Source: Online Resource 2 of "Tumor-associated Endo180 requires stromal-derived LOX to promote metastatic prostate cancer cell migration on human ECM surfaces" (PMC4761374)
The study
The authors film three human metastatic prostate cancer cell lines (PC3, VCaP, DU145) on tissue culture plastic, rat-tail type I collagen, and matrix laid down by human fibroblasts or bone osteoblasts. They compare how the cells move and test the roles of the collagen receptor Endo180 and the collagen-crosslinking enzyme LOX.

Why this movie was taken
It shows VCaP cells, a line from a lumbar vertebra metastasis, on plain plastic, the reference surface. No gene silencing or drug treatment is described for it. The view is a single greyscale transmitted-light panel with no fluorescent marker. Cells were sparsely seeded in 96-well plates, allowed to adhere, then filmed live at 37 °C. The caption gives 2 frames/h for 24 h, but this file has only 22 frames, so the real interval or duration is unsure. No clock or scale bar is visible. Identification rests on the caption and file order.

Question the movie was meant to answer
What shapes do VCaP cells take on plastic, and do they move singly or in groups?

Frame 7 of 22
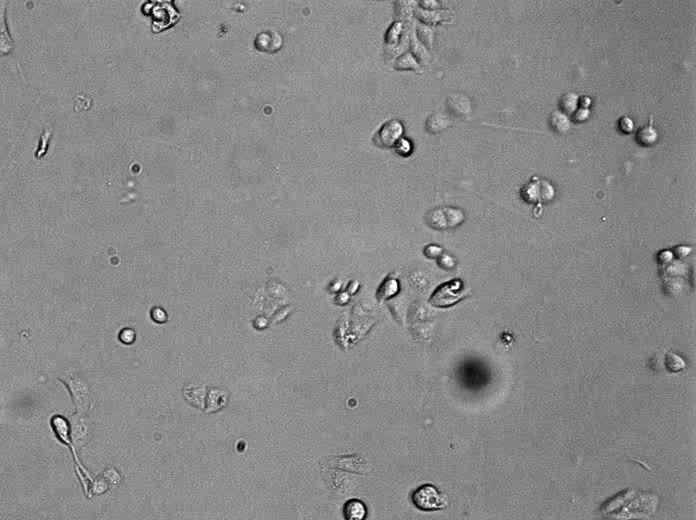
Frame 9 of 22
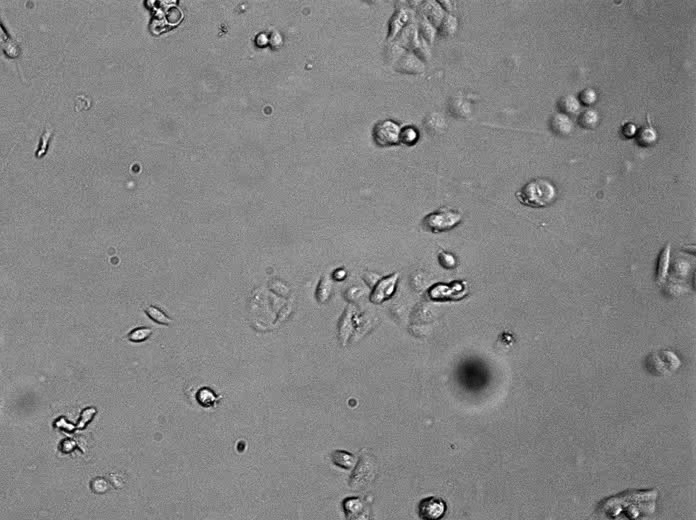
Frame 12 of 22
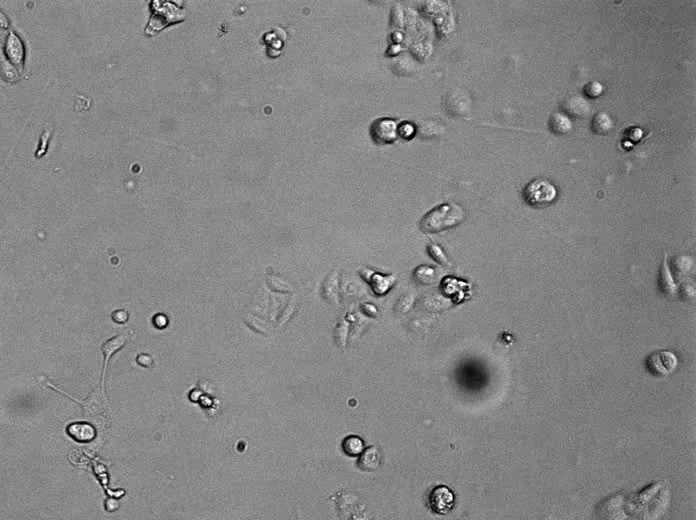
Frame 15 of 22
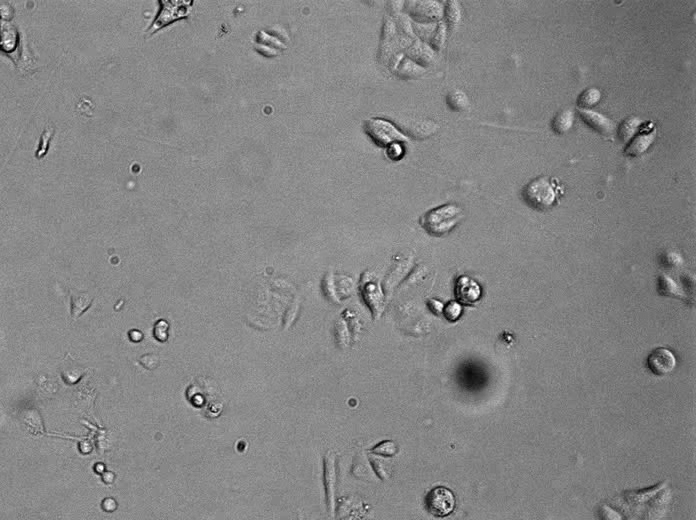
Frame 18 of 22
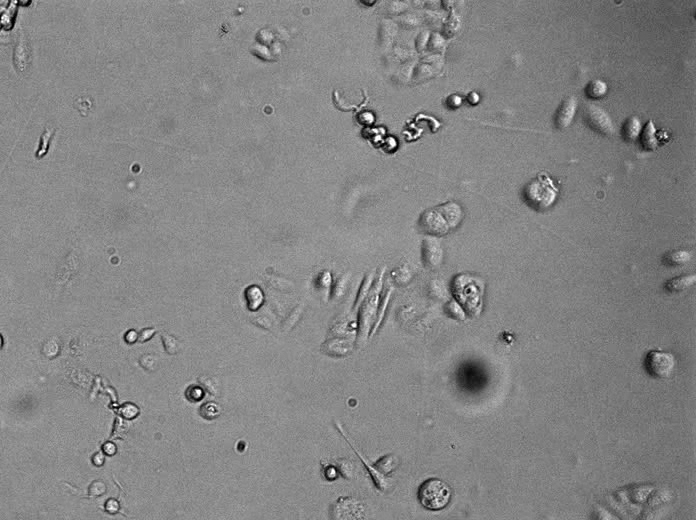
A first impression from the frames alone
One cell of a pair shrinks away, its remnant stays on the partner, and a quartet cell takes up the contact. The two cells are about equal in frames 1-5. The left one then becomes smaller and darker through frames 6-10 and looks like two small bodies in frame 11. A small bright body then lies below the partner (12-13), at its lower right (14), over it (15-16) and at its far edge (17-20), while the partner flattens and a quartet cell moves in against it (14-15). My notes called this a pair that was flattening and missed the loss. Inference: one cell probably dies by shrinkage, and its corpse is carried, tethered or partly engulfed by the survivor, which gains a new neighbour. If so, epithelial tumour cells clear a dead neighbour while the contact is refilled.

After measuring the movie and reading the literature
A shrunken cell's remnant stays on its neighbour
In one touching pair of cultured prostate cancer cells, one cell shrinks and probably dies, a small remnant stays against the living partner to the end of the movie, and a recently born cell from a nearby group comes into contact with that partner.

What cannot be tested comes first. The movie has no death marker, membrane label or depth, so death is inferred from shape, and engulfment and cause are open. The case is one pair in one movie; 0 of 5 other movies sampled showed the whole sequence.

Two rounded cells touch at the far right of the field, beside a small group that becomes a quartet by two divisions in frames 3-8. The pair starts equal. The left cell's bright core then falls from 95 to 27 px by frame 11, while its partner's goes from 97 to 122 px; watershed outlines fall from 504 to 289 px by frame 10. Not every measure agrees as strongly: a looser outline falls only from 609 to 480 px, and a radial estimate was flat until frame 12. In frame 11 the cell looks like two small parts. A fitting bright body is present in every frame 12-22, moving from the lower left to the far right of the partner, with jumps of up to 26 px. It is granular from frame 18 and never re-spreads. Drift is at most 1.6 px.

The best reading is spontaneous death by shrinkage with a retained remnant, about 78%. The comparison divisions next door finish in one to three frames and give spreading daughters, which speaks against mitosis. A living, rounded-up cell remains possible.

Two parts of the interpretation go beyond the evidence. Clearance is not shown: the body lies at or outside the survivor's edge in frames 17-20 and is still there at the end. Refilling as a response is not shown either, although one measurement favours it: the incoming cell approaches the partner's original position at 3.5 px per frame before frame 11 and 8.5 after, while its sister hardly approaches. But it was newly born, nearest, already heading that way, and met a survivor that had moved toward it. One cell of four cannot separate recruitment from dispersal after division.

Refractile bodies held on live cells also occur elsewhere: on another cell in this movie for all 22 frames, and in 2 of 5 other movies.

The source paper does not discuss death in the passages searched. Its Fig. 2a still shows this field near frame 8 with the smaller cell unmarked; Figs. 3, 4, 6 and S1 do not plot it. The nearest opened work already shows neighbours moving toward apoptotic cells and uptake of dead cells by non-professional cells. What is left is a small unlabelled example.

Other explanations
(1) Mitosis or abnormal division at f11, about 8%. For: two parts in f11. Against: the 2 quartet divisions used as comparison finish in 1-3 frames with daughters that spread; this product does not spread. (2) Living cell that has detached and rounded up, about 12%. For: smooth bright sphere in f12-14 and the modest outline loss. Against: core loss, break-up, later granularity. (3) Unrelated debris replacing the cell, about 4%. For: the jumps at f11-12 and f14-15. Against: a single fitting body in each frame. (4) Q is recruited by the dying cell or the vacated side, about 20%. For: Q's approach more than doubles after f11 (3.5 to 8.5 px/frame), which is outside placement error, and its sister does not approach. Against: 1 of the 4 quartet cells came in by f15, the nearest and newly born one; it was already approaching before the break-up; the survivor also moved toward it; no comparison with cells near no death. A second quartet cell did stretch toward the contact in f15-16 but drew back by f17. Post-mitotic dispersal and chance meeting remains the null. (5) Engulfment, about 12%.

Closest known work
Nearest opened: PMC7810754 (passages): MDCK neighbours extend lamellipodia and move toward an apoptotic cell as it is extruded. Same: neighbours move where a cell dies. Differs: confluent monolayer, reporters, many events. PMC6695441 (passages): 21 normal tissue cell lines take up dead cells of their own type, and uptake by cancer cells is described as long known. Differs: added necrotic cells, dyes. PMC12528690 (passages): dying adherent cells leave substrate-bound footprints; here the remnant is on a cell and moves. Abstracts only: PMC13181137 (prostate epithelium engulfs apoptotic neighbours), PMC7864402 (homotypic uptake of dead cells), PMC6994697 (label-free signs of apoptosis). What is left as new is small: one unlabelled example in a sparse prostate culture of a remnant held for 11 frames without shown uptake. One search for uptake in prostate lines returned nothing relevant, which does not prove absence.

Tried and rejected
Radial-profile radius: no shrinkage before f12, judged halo-driven. Automatic bright-body tracker: mixes mitotic cells with remnants, so used only to choose crops; no death count is claimed. Candidate repeats in the main movie not accepted as the same sequence: the round body near (383,148), whose origin precedes the movie, and the pair near (205,395), where f9-10 may be division. A large granular DU145 body (f14-22) lies beside a live cell but is not carried like this one. PC3-plastic crops gave no trackable case. Engulfment is not claimed.

